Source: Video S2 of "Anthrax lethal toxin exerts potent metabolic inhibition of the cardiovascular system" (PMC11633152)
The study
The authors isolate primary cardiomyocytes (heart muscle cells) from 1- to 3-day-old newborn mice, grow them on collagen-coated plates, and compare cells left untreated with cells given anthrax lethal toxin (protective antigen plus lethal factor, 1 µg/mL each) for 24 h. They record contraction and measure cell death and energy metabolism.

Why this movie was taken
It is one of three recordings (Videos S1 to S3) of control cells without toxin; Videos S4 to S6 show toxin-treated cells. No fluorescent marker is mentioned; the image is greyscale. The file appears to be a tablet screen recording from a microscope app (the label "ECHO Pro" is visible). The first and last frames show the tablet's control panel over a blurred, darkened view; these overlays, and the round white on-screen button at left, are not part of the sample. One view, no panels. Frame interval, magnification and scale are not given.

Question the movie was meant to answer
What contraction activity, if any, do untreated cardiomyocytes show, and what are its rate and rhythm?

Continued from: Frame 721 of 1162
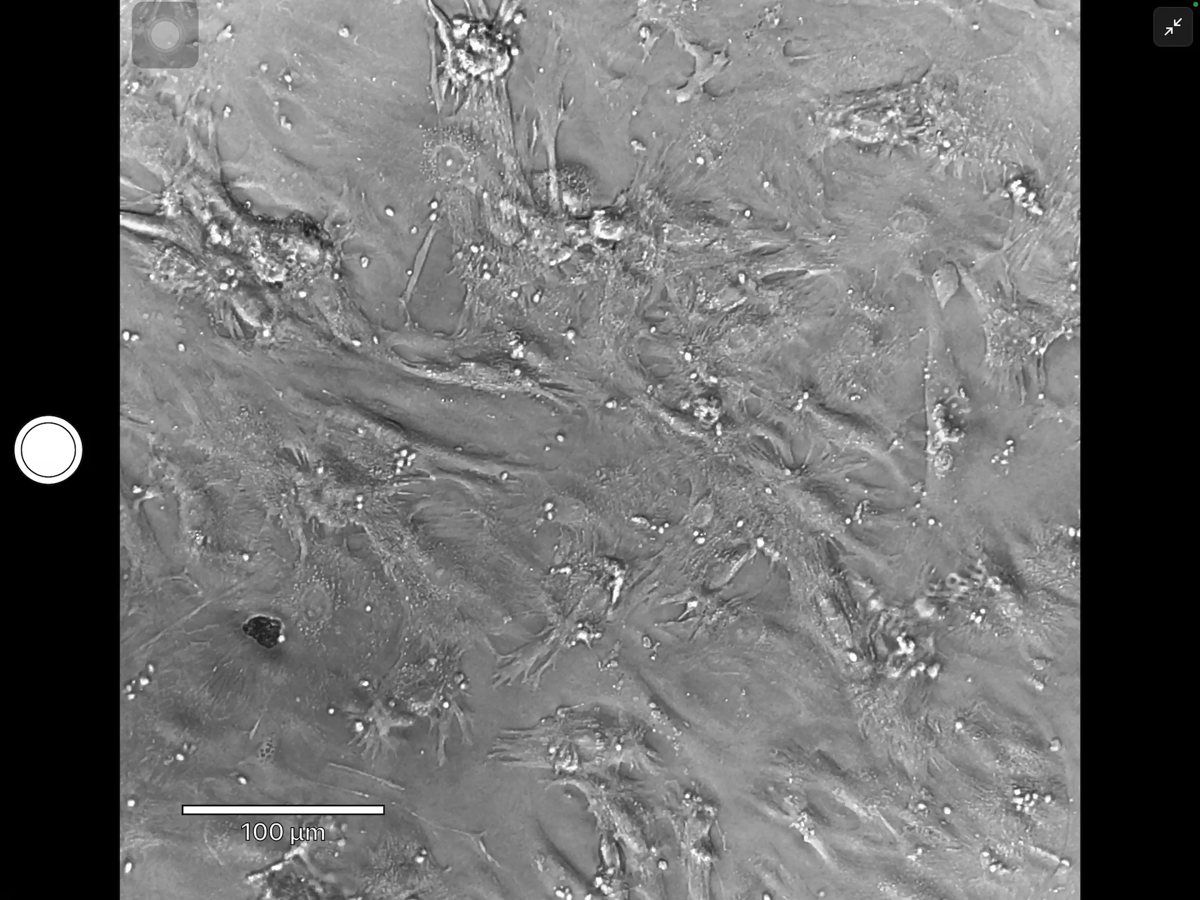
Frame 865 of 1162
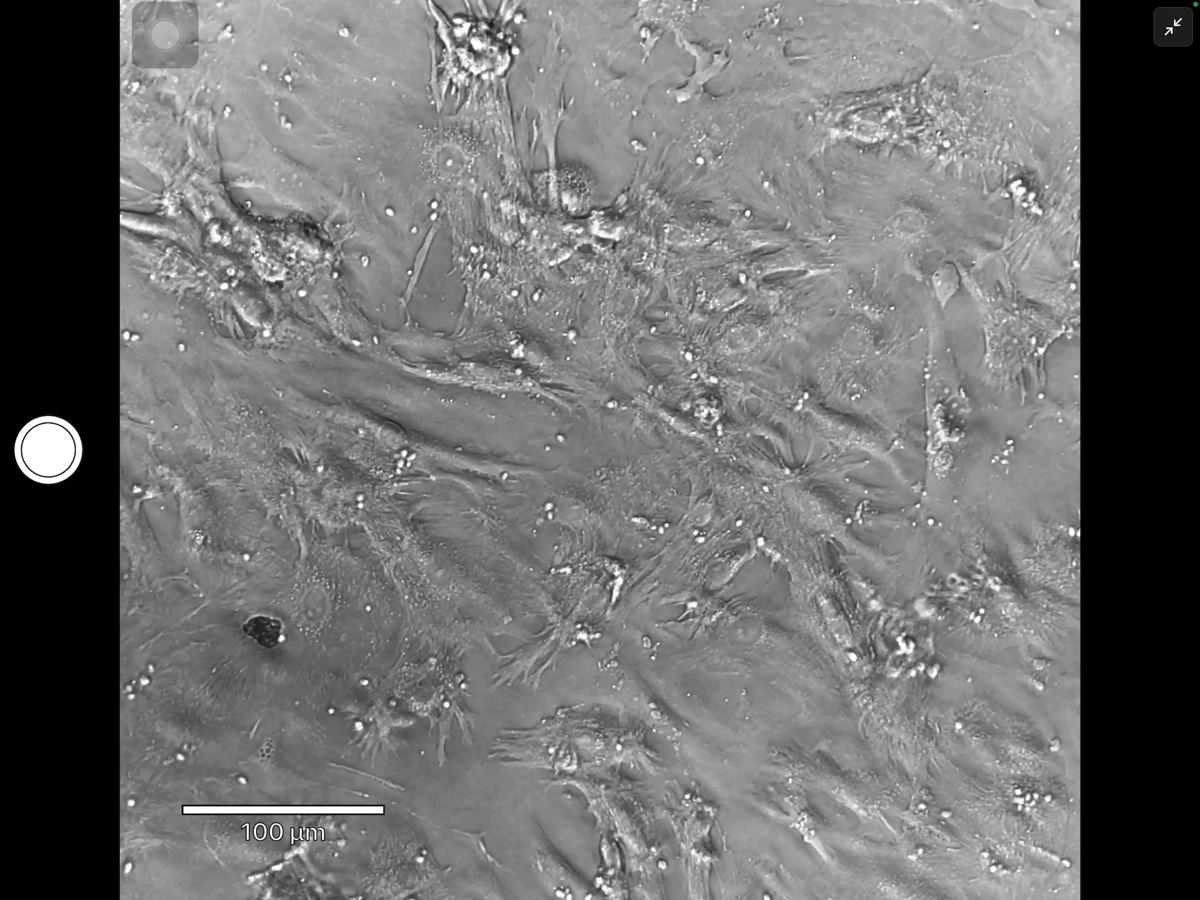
The granular cell group below the long spindle-shaped cells, toward the dark body, is contracting with the rest of the layer. Its soft shading deepens and pales because the thin cells thicken and shift by about half a micrometre, up to 1 µm, at every beat. Ten beats pass in this interval, about 14 frames apart, and this group, the left clump and the bright clump beneath the straight process all shorten together each time.

The group lies in the flatter part of the layer, so the cardiomyocytes are not limited to the raised clumps; spread cells also contract, with less visible movement because they are thin and broadly attached. The flat cells between these patches are displaced far less, which fits fibroblasts or other non-contractile cells. No patch drops a beat and none remains shortened.

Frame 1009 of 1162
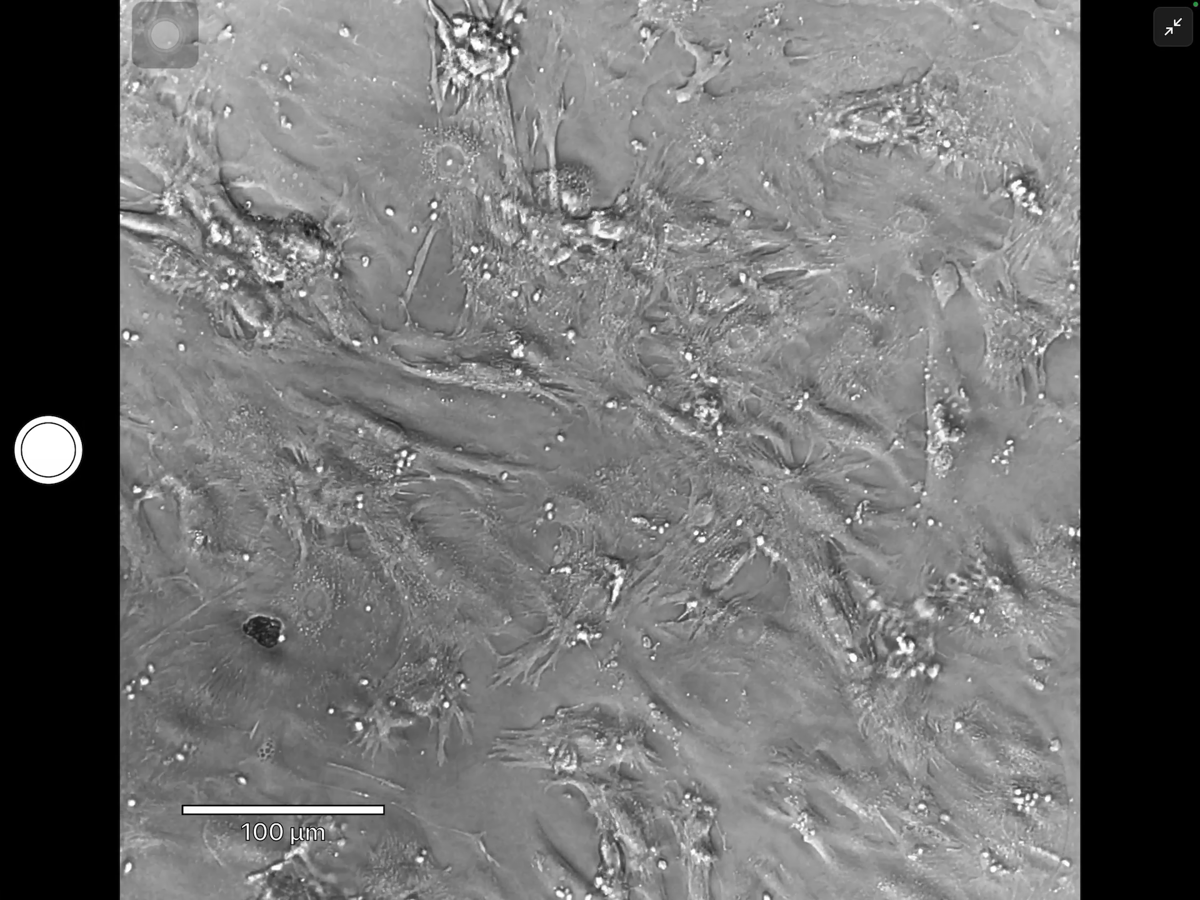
The layer continues to beat regularly, ten times in this interval, with beats about 14.4 frames apart against about 14 before. The difference is only a few per cent. It could be a slight slowing of the pacemaking cells, for example as the dish cools on the microscope, or a small change in how frames were stored, and it cannot be assigned from one recording.

The granular group, the left clump and the bright clump beneath the straight process keep shortening together, so their differing looks in single views come from where in the cycle each view falls. A steady interval with every site following is what a well-coupled network shows when one region fires first and the others follow before their own membranes reach threshold. Which cells lead cannot be told here, since the start times differ by less than the frame spacing. The dark body and slender cell stay in place, and no clump detaches.

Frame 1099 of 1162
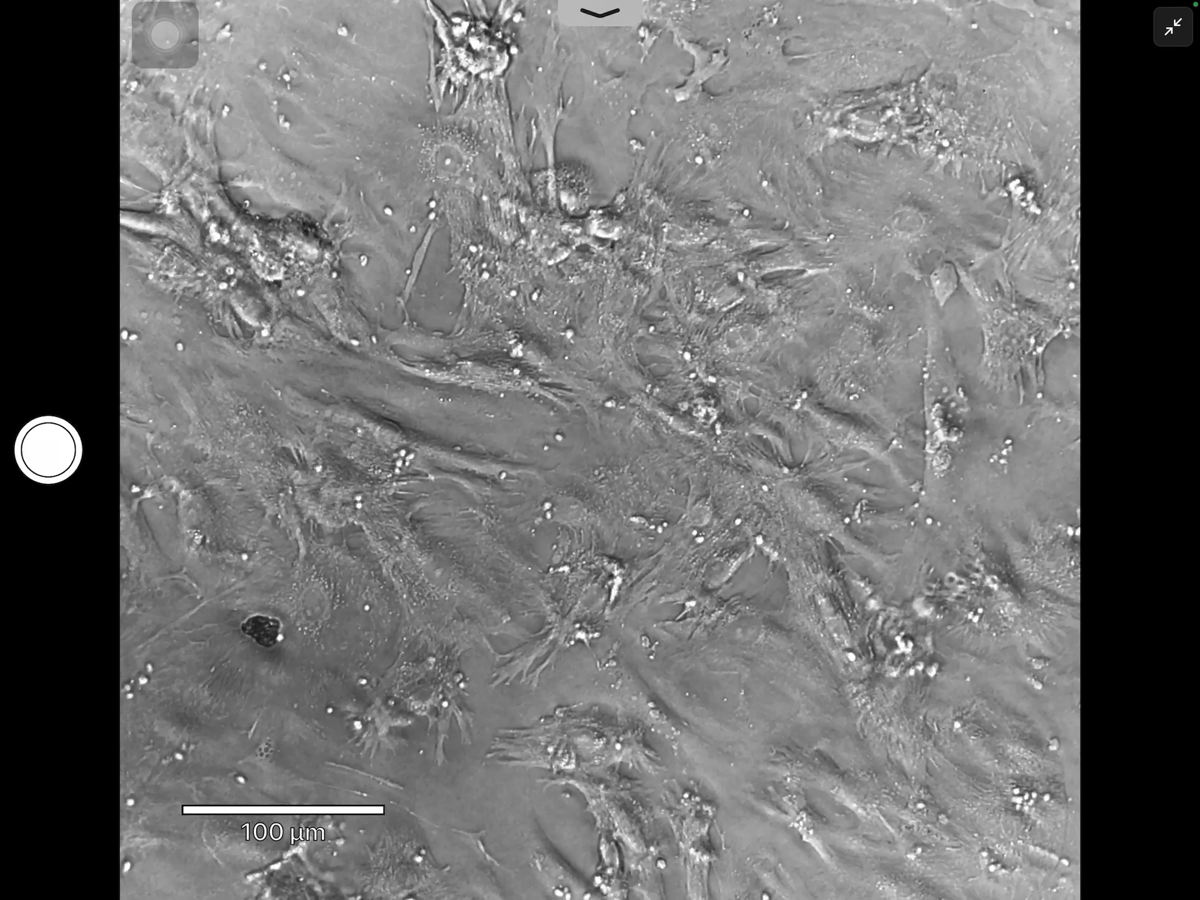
The heart muscle cells contract six more times, and the left clump, the bright clump beneath the straight process and the granular group remain in step. Four of the five intervals are 13 to 14 frames, matching the established rhythm. One, beginning near frame 1060, lasts about 20 frames, with a longer hold and a slower release.

That long beat might be a brief pause in pacemaking or slow calcium clearance. However, the whole field, dark body included, is jolted by about 1 µm at the same time, and the tablet's panel handle appears soon after, so touching the device and uneven frame storage are the likelier cause. The next beat is normal in timing and form at every site, which argues against an arrhythmia taking hold.

Flat neighbours and the slender cell still hardly move. No clump detaches, rounds up or remains shortened, so these untreated cells show steady, reversible contraction to the end of the clear view.

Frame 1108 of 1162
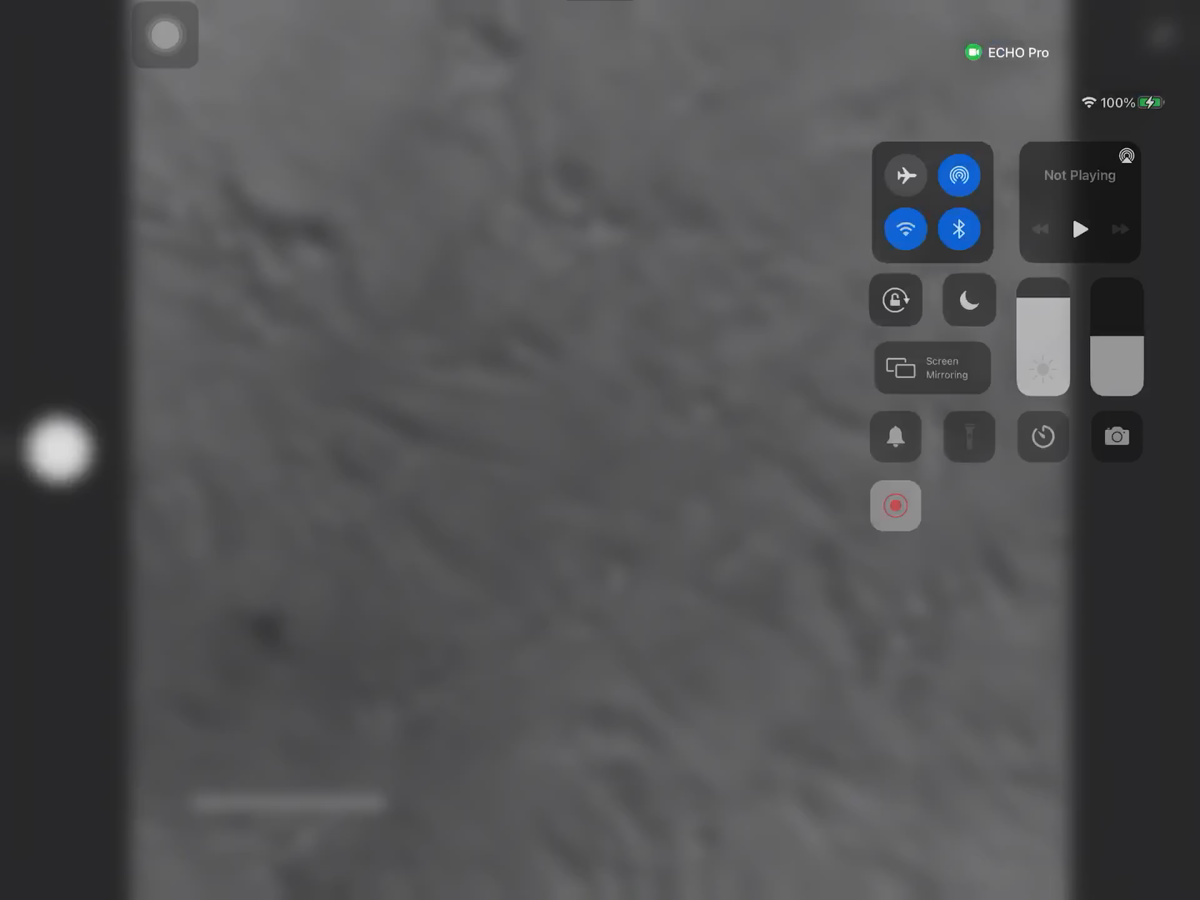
The heart muscle cells are relaxing from their last visible contraction when the clear view ends. Over the one or two readable frames the left clump and the other contracting groups move back toward their resting form while the dark body stays put. The tablet's control panel then blurs and dims the layer, so the loss of cell borders is not a response of the culture, and the blurred picture that follows appears to be held rather than live.

The readable part of the recording therefore closes on a culture that is attached, beating in step and without lasting contracture. Its contractions recur about every 14 frames at the usual frame spacing, which would be roughly 130 beats per minute if that spacing is 30 frames per second. That steady, shared rhythm is the untreated baseline against which the toxin-treated cells can be compared.

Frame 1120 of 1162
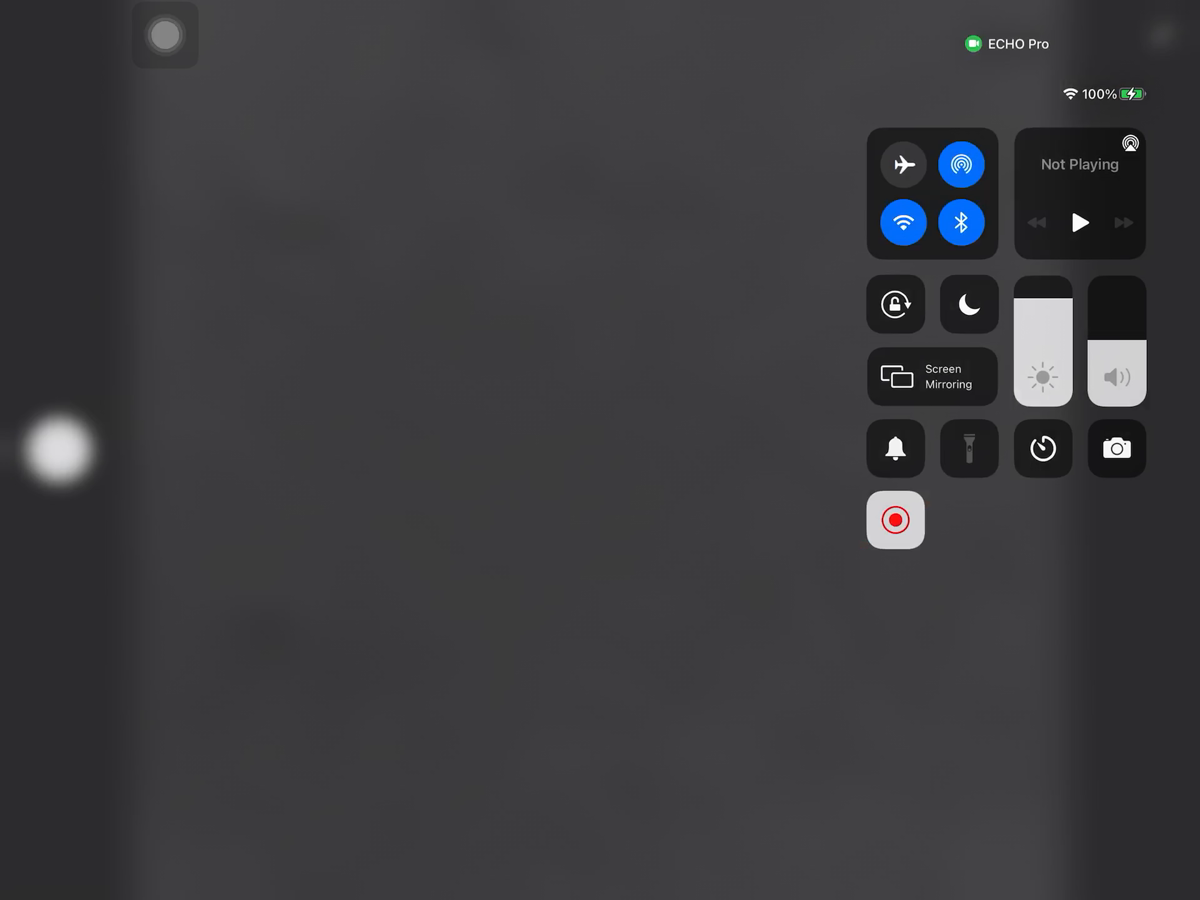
Nothing new can be learned about the heart muscle cells here. For the first eight frames or so the left clump's dark rim and the dark body stay in place through the tablet's blur, but a layer that was beating every 14 frames should have changed form at least once in that time, and it does not. The picture is therefore probably a held snapshot, and its stillness does not mean that the cells have stopped.

By the end almost all cell contrast is lost at once across the field. Cells that died, detached or relaxed would change one by one or clump by clump, so this is the overlay darkening the view. The membrane firing and calcium cycling behind the beat probably continue unseen.

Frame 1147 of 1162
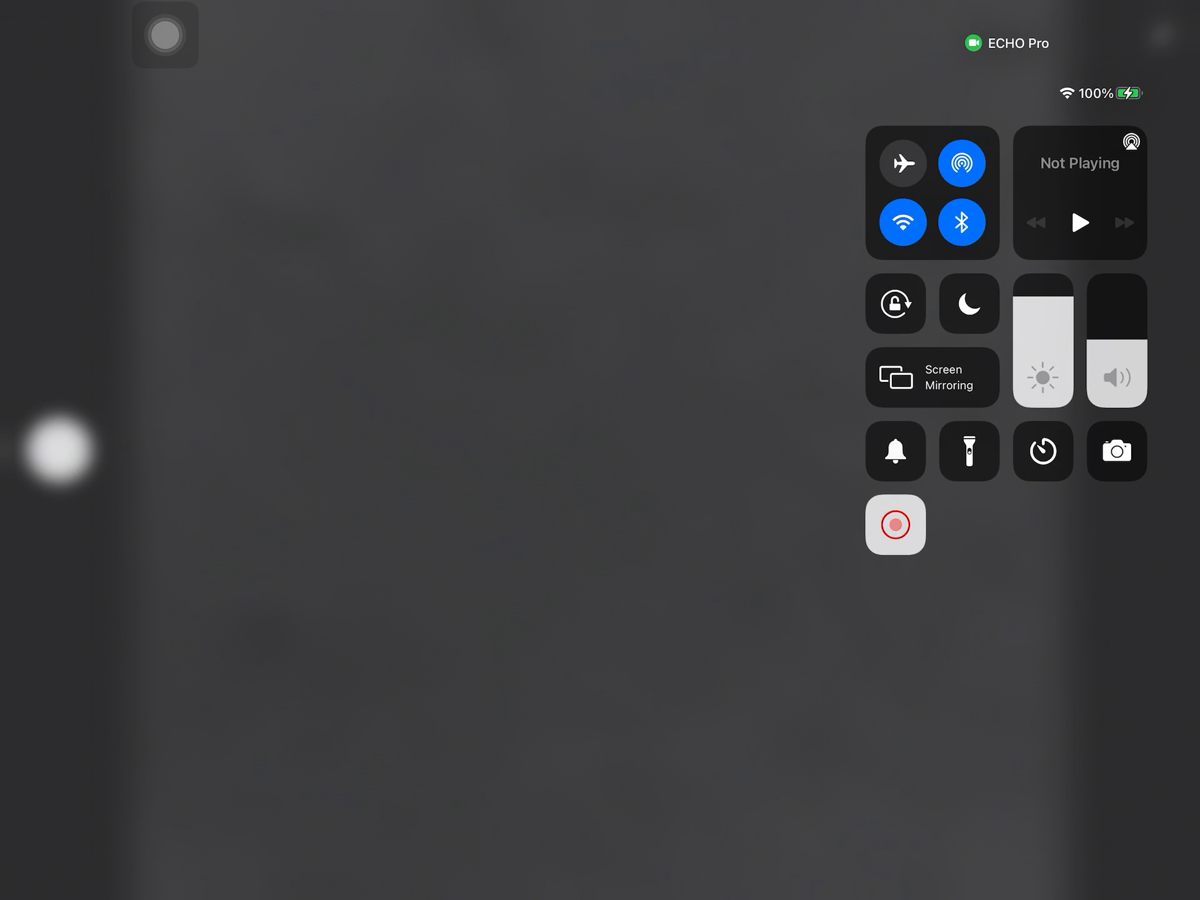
The heart muscle cells show no readable change over these 27 frames, and none could be expected. The faint trace of the dark body and of the layer stays fixed throughout, although the cells were beating every 14 frames when last clear and would have gone through about two cycles. The tablet is therefore probably holding a blurred picture, so the stillness reports neither rest nor a steady dish.

The untreated baseline stays as it was at the end of the clear view: an attached layer whose separate groups of cardiomyocytes contract together, regularly and reversibly. Calcium cycling and cross-bridge shortening probably go on beneath the overlay, but nothing visible reports them.

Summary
Neonatal cardiomyocytes can beat unpaced: the membrane fires, calcium releases from the sarcoplasmic reticulum, cross-bridges shorten the cell, and SERCA and the sodium-calcium exchanger clear calcium so that it relaxes. Gap junctions can share that impulse. These steps are known from other work.

This untreated culture is readable from about frame 83, apart from two white frames, to 1101, and it beats throughout. It is a nearly continuous layer of broad, flat cells, probably including fibroblasts, around raised and spread groups that contract. From frame 103 to 1099 there are 65 contractions. Each is a quick inward pull of about two frames, a hold, and a slower release of about three frames. The strongest movement, up to about 3 µm, is in the cells beneath the long straight process; the left clump moves up to nearly 2 µm, other groups about 1 µm or less, and the slender cell and dark body hardly at all. Between frames 83 and 115 the whole field also slides back by about 10 µm, which is dish or field movement. No clump detaches or stays shortened. The blurred views at both ends are almost certainly held pictures and say nothing about beating.

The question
The untreated cells contract regularly and together. From about frame 346 to 1060 beats come every 14.0 frames, with a beat-to-beat spread of about 4 to 5 per cent that is partly sampling error, and none is dropped. If that stretch was stored at 30 frames per second, the rate is about 130 beats per minute; the file gives no frame interval. Near frames 100 to 160 and 217 to 345, and once near 1060, beats take up to twice as many frames. Pull and release stretch too, and the two sister control recordings show a similar early stretch, so uneven frame storage is the likely cause, not a slower heart rhythm.

Eight widely separated groups shorten within about half a frame of each other at almost every beat, so the layer behaves as one coupled unit. The sister controls also beat steadily, about every 16 to 17 frames. In one toxin-treated recording I compared (Video S4), the dominant motion instead shows two isolated contractions in a long quiet stretch and then a sudden fast run.

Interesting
First, groups more than 300 µm apart beat in step while much of the layer between them hardly moves. Gap junctions through thin cardiomyocytes, or through fibroblasts, could carry the impulse. I am confident of the synchrony, not of the route. Fast calcium or voltage imaging, connexin 43 staining and a gap-junction blocker would test it. Blebbistatin would show whether mechanical pulling helps; in murine cultures it left the mean beat rate unchanged but simplified where beats arose (PMC9541716).

Second, only about an eighth of the field moves by more than 0.5 µm. The still, flat cells, one with fine parallel lines, could be cardiac fibroblasts that anchor the layer and absorb force. Staining troponin T and vimentin would identify the cells; traction force microscopy, with fibroblasts depleted or not, would test the damping.

Third, granules ring pale nuclei in several spread cells, and a small honeycomb-like cluster lies just below the dark body (103, 145, 865). These could be mitochondria, lysosomes or lipid droplets, which bears on the energy needed to beat at this pace. The arrangement is clear, its identity a guess. BODIPY, LysoTracker and TMRM would separate them. Lethal toxin reduces and slows shortening and relengthening in isolated mouse heart cells (PMC2954163), so stroke times as well as rate would be worth comparing in treated cultures.

